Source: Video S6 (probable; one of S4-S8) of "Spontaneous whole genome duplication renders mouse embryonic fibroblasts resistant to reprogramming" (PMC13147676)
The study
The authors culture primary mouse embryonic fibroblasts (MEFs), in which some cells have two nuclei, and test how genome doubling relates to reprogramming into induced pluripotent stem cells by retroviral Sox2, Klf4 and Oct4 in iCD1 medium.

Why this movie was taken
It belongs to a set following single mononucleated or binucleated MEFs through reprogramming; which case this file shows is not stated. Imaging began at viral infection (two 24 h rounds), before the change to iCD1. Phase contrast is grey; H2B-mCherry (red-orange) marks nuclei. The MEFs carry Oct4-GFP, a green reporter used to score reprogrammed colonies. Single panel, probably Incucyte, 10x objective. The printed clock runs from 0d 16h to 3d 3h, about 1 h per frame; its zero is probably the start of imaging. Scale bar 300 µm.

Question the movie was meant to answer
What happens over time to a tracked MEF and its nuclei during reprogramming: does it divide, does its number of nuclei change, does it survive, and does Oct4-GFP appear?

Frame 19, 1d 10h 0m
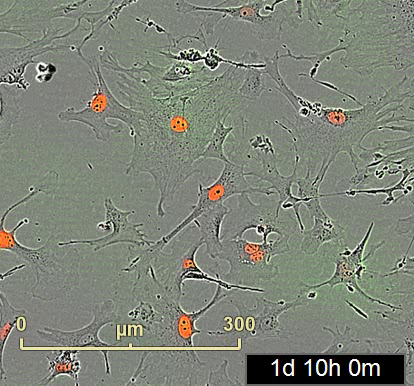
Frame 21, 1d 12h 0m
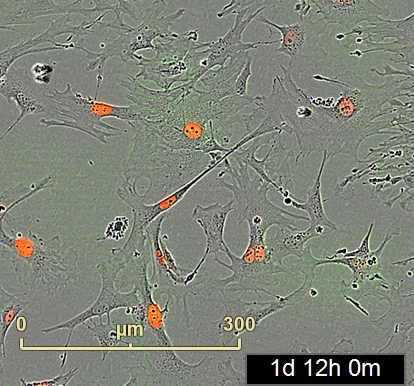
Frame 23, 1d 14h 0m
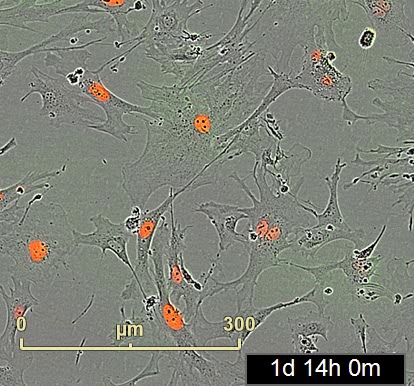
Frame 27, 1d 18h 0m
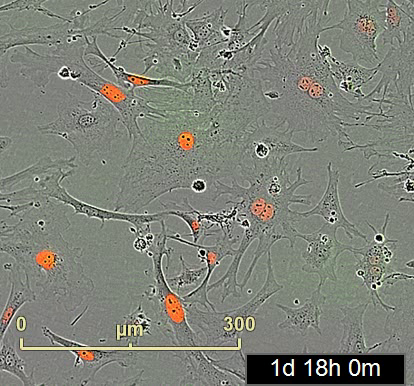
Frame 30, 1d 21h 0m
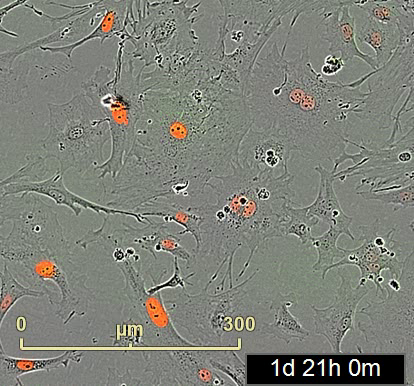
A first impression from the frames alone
Apparent cytokinesis failures cluster in the infection window; labelled divisions after about 2d 0h all give separate cells. Seen: three labelled cells round up at about 1d 9h, 1d 13h and 1d 23h and re-spread with two touching, nucleolated nuclei. Labelled divisions at about 2d 7-9h, 2d 10-12h, 2d 19-20h and 2d 21-22h give nuclei in separate cells or well apart. Some earlier divisions (1d 16-18h, 1d 19-20h) also succeeded, so the split is not absolute and the numbers are very small. Inference: binucleates may be produced by the infection period (virus, additive, handling or culture stress) rather than only pre-existing. Envelope-mediated cell fusion is a less likely route here because each pair follows rounding of one cell. Hourly sampling caught no furrow.

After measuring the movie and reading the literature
Failed cell splitting during virus infection: expected background
In this movie three mouse fibroblasts clearly end a division with two nuclei during the virus-infection days, but the paper shows that about 4 in 10 divisions end that way without the reprogramming virus and chose this movie for such a failure, so the apparent clustering in time is not good evidence that infection causes it.

No mock-infected movie, membrane marker or unselected count is available, so the cause proposed by the first reader cannot be tested directly. The divisions themselves can be checked. All three named failures are there at hourly resolution. A labelled fibroblast in the centre has one nucleus at 1d8h, is round at 1d9h and then carries two touching nuclei. A second, upper right, rounds at 1d13h and remains a spread cell with two nuclei to the end. A third rounds at the left edge at 1d23h, arriving from outside the frame, so its mother may already have been binucleate. Two less certain failures, at the bottom edge and top right, also precede 2d. After 2d 0h, five of five labelled divisions give nuclei that part.

The split is weak evidence. The reader's three of five against none of four gives p=0.17. Other scorings run from 0.048 to 0.18, and the lowest becomes 0.11 without the cell chosen for failing. The movie is not a random sample: it is Case 2 of Fig 2B, and the authors set out to follow cells that became binucleate in the two infection days. Fig 4F shows further cells chosen the same way. Of three early successes, two come from mothers that already had two nuclei, a division the paper illustrates in Fig S3.

A special effect of infection is not needed. The paper plots about 39% binucleate outcomes per mitosis in passage 2 MEFs without the reprogramming virus, and about 3% with a p38 inhibitor. Movie S9 shows one such cell. At that rate, three or more failures in six has probability 0.43, and none in five 0.08. Those cells differ in passage and reporter, so this is a guide rather than a matched control.

Two of three other reprogramming movies, S5 and S7, repeat the early failure, but they were chosen for it. S4 has two early successes and, at 3d6h, a rounding that ends in one lobed nucleus, which looks like a failed division after the medium change.

What remains is a modest question: does cytokinesis improve once cells enter reprogramming medium? None of five failing here fits, as does the Discussion's remark that the factors relieve p38 restraint; the S4 event counts against it. Unselected fields with mock-infected controls and a membrane marker could decide. Failure in the infection window is already in the source paper, and the infection-cause reading is not supported.

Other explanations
1. Infection, additive or handling raises failure (about 6%). For: 3 of 3 clear failures, and both candidates, fall before D0. Against: similar rate without SKO virus (Fig 3B); early successes here and in S4. The comparison cells were engineered earlier, so only acute SKO infection is addressed.
2. Failure truly falls after D0 because iCD1, factors or loss of serum improve cytokinesis (about 10%). For: 0 of 5 here; the Discussion says the factors alleviate p38 suppression. Against: p=0.11 without the selected cell; one failure-like event at 3d6h in S4; the dividing population also changes.
3. Paired nuclei in two overlapping daughters (about 3%). Against: centre and upper-right pairs stay together for over 30 h in one visible spread cell. Not excluded for the two edge candidates.
4. Virus envelope-driven cell fusion (about 1%). Against: each named pair appears about an hour after one cell rounds.

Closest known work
PMC13147676 (source; the only paper opened): same cells, same failure in the infection window, and a rate without SKO virus; differs in giving no comparison before and after D0. That comparison is all that is left as new, and it is unproven.
PMC4505553 (abstract opening only): failed cytokinesis giving binucleate fibroblasts in phosphovimentin-deficient mouse wounds; different cause.
PMC5412395 (abstract opening only): v-Src cytokinesis failure; an oncogene, not infection.
PMC4496358 (abstract opening only): HIPK2 loss and cytokinesis failure, MEFs included; genetic cause.
Three searches returned no paper on failure clustering in a reprogramming infection window.

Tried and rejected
Automatic rounding detection as a stand-alone count: it found known mitoses but also dying and autofluorescent cells and missed late divisions, so it only prompted inspection. Reading the 1d19-20h success as an ordinary division: rejected, the mother was binucleate. S5 edge cell f38-43 (1d22h-2d3h): history not visible, not scored. Centre cell rounding at f55: not scored as mitosis; Fig 2B shows it as death. Pooling S4, S5 and S7 into one rate: rejected, too many events unresolved.

